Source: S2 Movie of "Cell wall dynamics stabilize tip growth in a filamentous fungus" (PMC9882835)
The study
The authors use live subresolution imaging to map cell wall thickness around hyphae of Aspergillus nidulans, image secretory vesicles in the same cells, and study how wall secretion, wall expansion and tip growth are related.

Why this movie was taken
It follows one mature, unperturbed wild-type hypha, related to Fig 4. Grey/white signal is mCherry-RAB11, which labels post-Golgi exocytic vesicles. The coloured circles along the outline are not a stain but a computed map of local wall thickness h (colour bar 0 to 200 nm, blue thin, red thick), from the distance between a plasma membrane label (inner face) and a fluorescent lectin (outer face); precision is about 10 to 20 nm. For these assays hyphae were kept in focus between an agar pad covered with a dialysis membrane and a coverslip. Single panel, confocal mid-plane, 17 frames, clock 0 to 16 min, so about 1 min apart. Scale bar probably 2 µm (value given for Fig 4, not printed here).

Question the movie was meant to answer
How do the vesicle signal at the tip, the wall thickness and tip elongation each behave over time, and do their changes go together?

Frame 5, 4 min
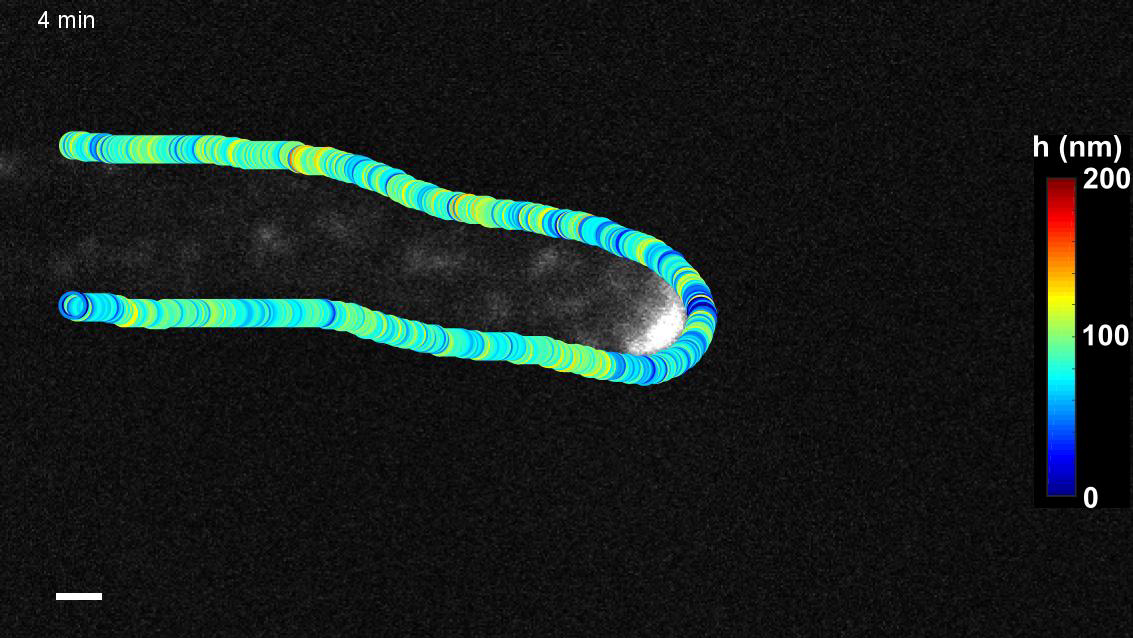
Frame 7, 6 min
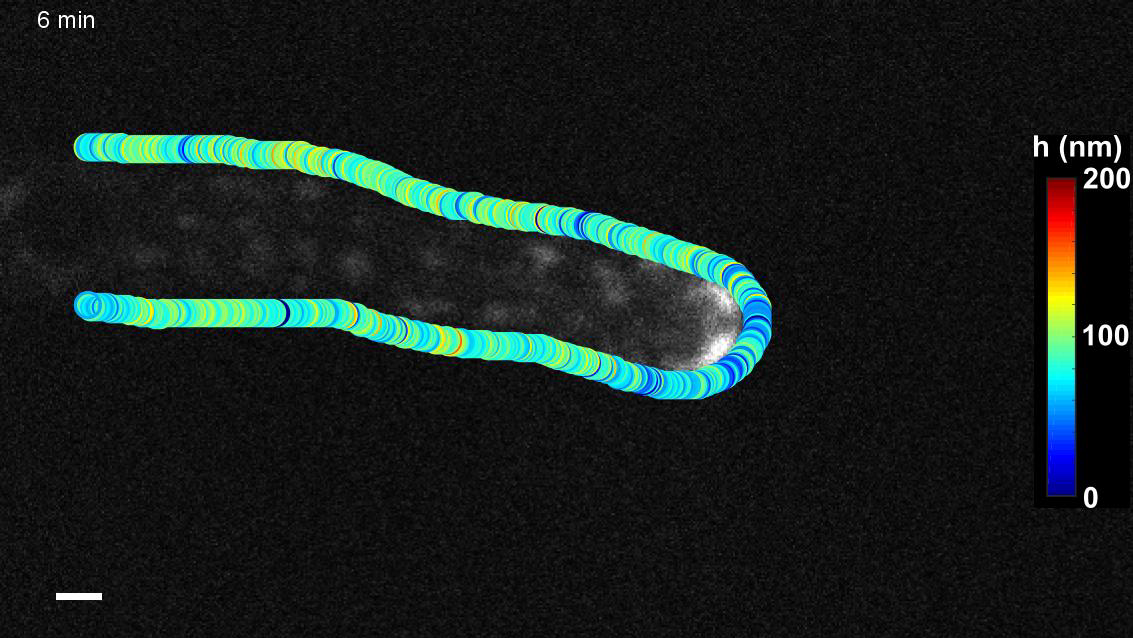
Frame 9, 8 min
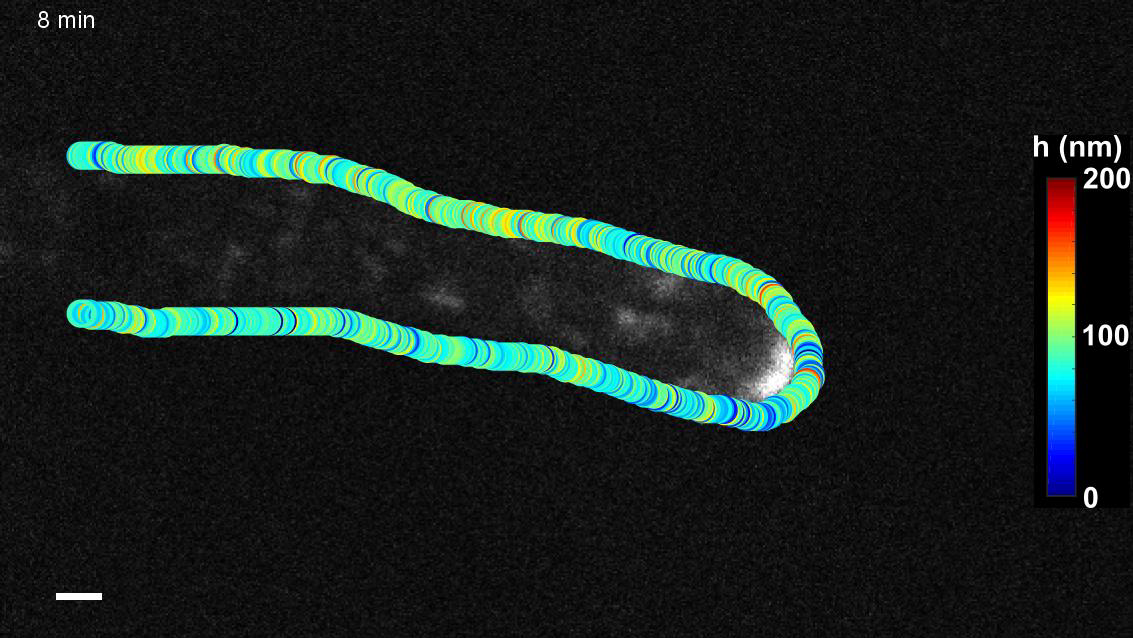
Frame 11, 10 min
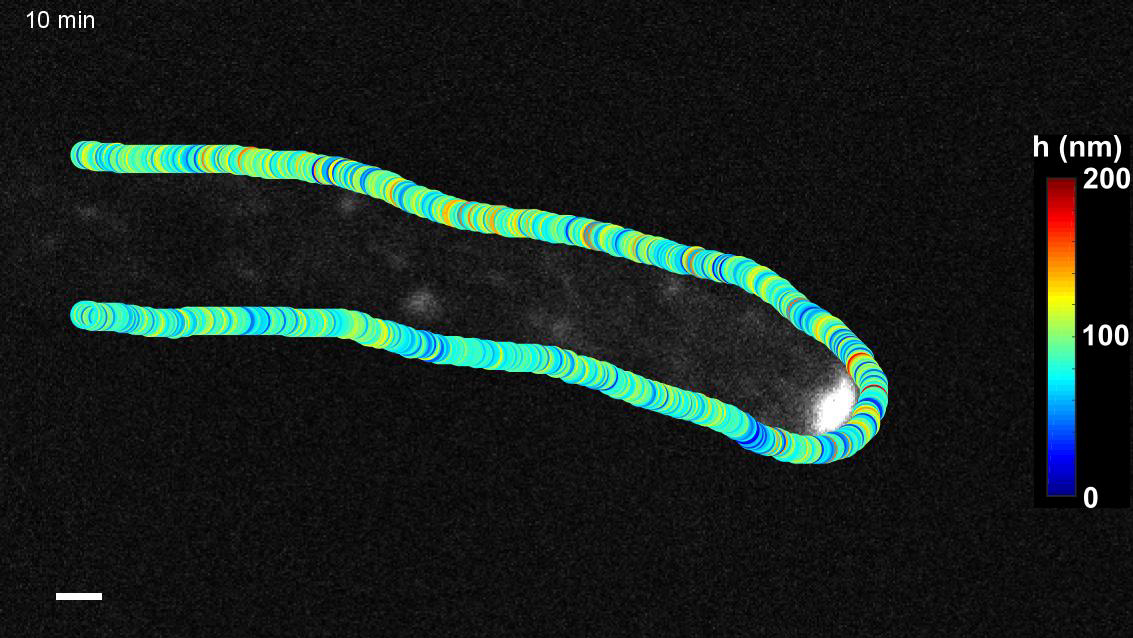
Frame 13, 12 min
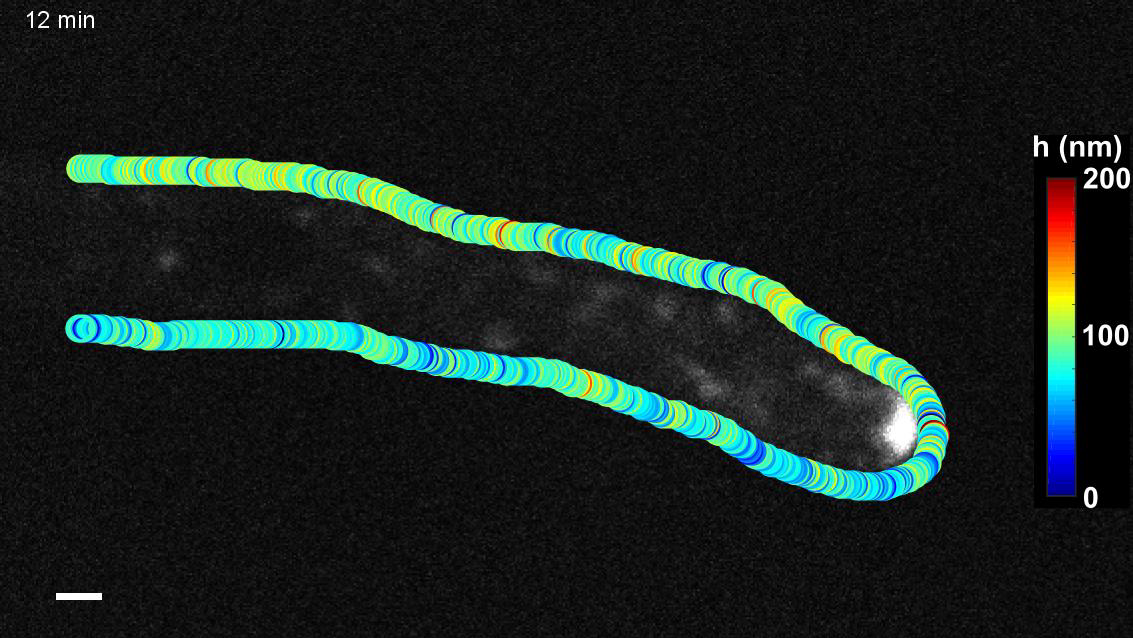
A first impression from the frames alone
Cap splits into two flanking patches, one wins, and the hypha turns toward it. Frames: the cap is a single compact mass at 5 min, with a faint streak trailing behind it. At 6 min it is two patches either side of an emptied apex, and at 7 min a single cluster remains on the flank that held the stronger patch. The new dome bulges from that side by 9 to 10 min. Inference: this resembles a transient competition between two polarity sites with a winner-takes-all outcome, perhaps an aborted tip split that ends as a turn. Off-centre clusters preceding turns are known in this species, but here the steering is preceded by a breakup of the cap rather than a smooth slide.

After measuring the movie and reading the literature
Vesicle cap briefly splits at a growing tip
In 1 of 17 one-minute frames of one freely growing fungal thread, the cluster of secretory vesicles at the tip appeared as two side patches and only the brighter side was still lit a minute later; the tip then bent slightly that way, but three other small bends in the movie had no split before them, so a steering role is not shown.

The tests that would separate competing sites from one ring cut by the focal plane, a z-stack and a polarity marker, cannot be run on this movie. What follows is one event in one hypha.

In 1 of 17 frames the vesicle cap is two patches beside a dimmer apex (6 min). Along the dome the signal drops by 126 grey levels between peaks of about 220; the other 16 frames give 27 or less. The patches still join at a lower threshold. The lower side is brighter, 221k against 151k, and only it remains at 7 min. The observation is confirmed.

It falls within a weak spell. Dome signal drops from 162 to 90 between 4 and 7 min and recovers to 143 by 10 min; growth is slowest at 5 to 7 min and the dome widens. The signal had been falling from 194 since the start, however, growth had slowed already, and later dips at 12 and 15 min had no split. The authors plot what appears to be this spell in Fig 4B and print the split frame in Fig 4A without comment in the passages read.

The steering claim does not hold up well. Of 4 heading changes, 1 follows the split. The tip then heads at 23 to 35 deg, but it had headed at 21 to 26 deg at 2 to 4 min, when the cap already lay on that side. Simple cap position does not predict heading well either: r = 0.32 at best, and heading swung up just after the cap was lowest-sided at 4 min.

None of 5 other movies opened shows a split in a free tip. Against an obstacle, 1 of 3 cells shows flank patches before turning, 1 turns and later grows from a second site, and 1 turns as the cap slides. S5 to S7 are too coarsely sampled to exclude brief splits.

I favour a spontaneous slowdown in which one wandering domain weakens, spreads and re-forms off-centre (about 60%). A ring or crescent in section is about 20%, helped by flank-rich signal in myosin-V-deleted tips. Two competing sites are about 15%, and an artefact about 5%.

In print, the nearest opened work beyond the source is Neurospora apical splitting, where the Spitzenkoerper vanishes and two form, and Botrytis, where vesicles may fill only parts of the cap. Two relevant A. nidulans papers could not be opened. What remains new is one uncommented, transient two-patch cap in an unobstructed A. nidulans tip.

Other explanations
(1) Two competing polarity sites, an aborted apical split: about 15%. For: the stronger side survives, 1 of 1. Against: one frame, patches joined at threshold 90, no polarity marker, and the paper says apical branching was never seen without obstacles. Needs 3D imaging with a polarity marker; cannot be run here. (2) One ring or crescent cut by the confocal plane: about 20%. For: one plane only, and myoV-deleted tips show wall-hugging flank signal with a dimmer apex. Against: 16 of 17 frames lack a central gap of this depth and the next frame is one-sided. Needs a z-stack; cannot be run here. (3) Focus or display artefact: about 5%. Against: cytoplasm behind the dome is not dimmer (18.3 against 11.8 to 18.1), neighbouring frames change progressively, and the authors print the frame. No direct focus test was possible on the decoded overlay.

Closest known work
Nearest opened: PMC9882835 (source), same species and marker: vesicle domain disperses at obstacles and re-forms as one or two; it prints this split frame without comment. PMC6613077 (opened, passages): Neurospora Spitzenkoerper disappears and two form during collision splitting and, rarely, free apical branching; differs in that two branches result. It also reports small lateral oscillations in free hyphae. PMC12704382 (opened, passages): in free Botrytis hyphae, frames can light the whole cap, sections of it or submembranous spots, and less round signal goes with slower growth; in the passages read no turn is linked. PMC8092280 (opened, passages): Neurospora cap disperses and several tips form after channel exit. PMC4371639: abstract only. PMC4673053 and PMC5465874 (A. nidulans polarity and exocytosis) are not open and may hold a closer match. Left as new: one uncommented example of a transient two-patch cap, ending in one patch, in an unobstructed A. nidulans hypha.

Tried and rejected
Contour-arclength profiles were ragged and a thin-annulus profile had gaps from the overlay; a grey-pixel dome profile replaced them, and its settings were not varied. Headings from the geometric apex were too noisy. Cap angle against heading at lags -2 to 2 min gave r from -0.38 to 0.32 (gapped mask): no support for steering. Patch segmentation at threshold 90 found one joined object. A check sums are invalid for frames 15 to 17 (tip mislocated). Not run: 3D structure, polarity marker, direct focus check, measured heading error.

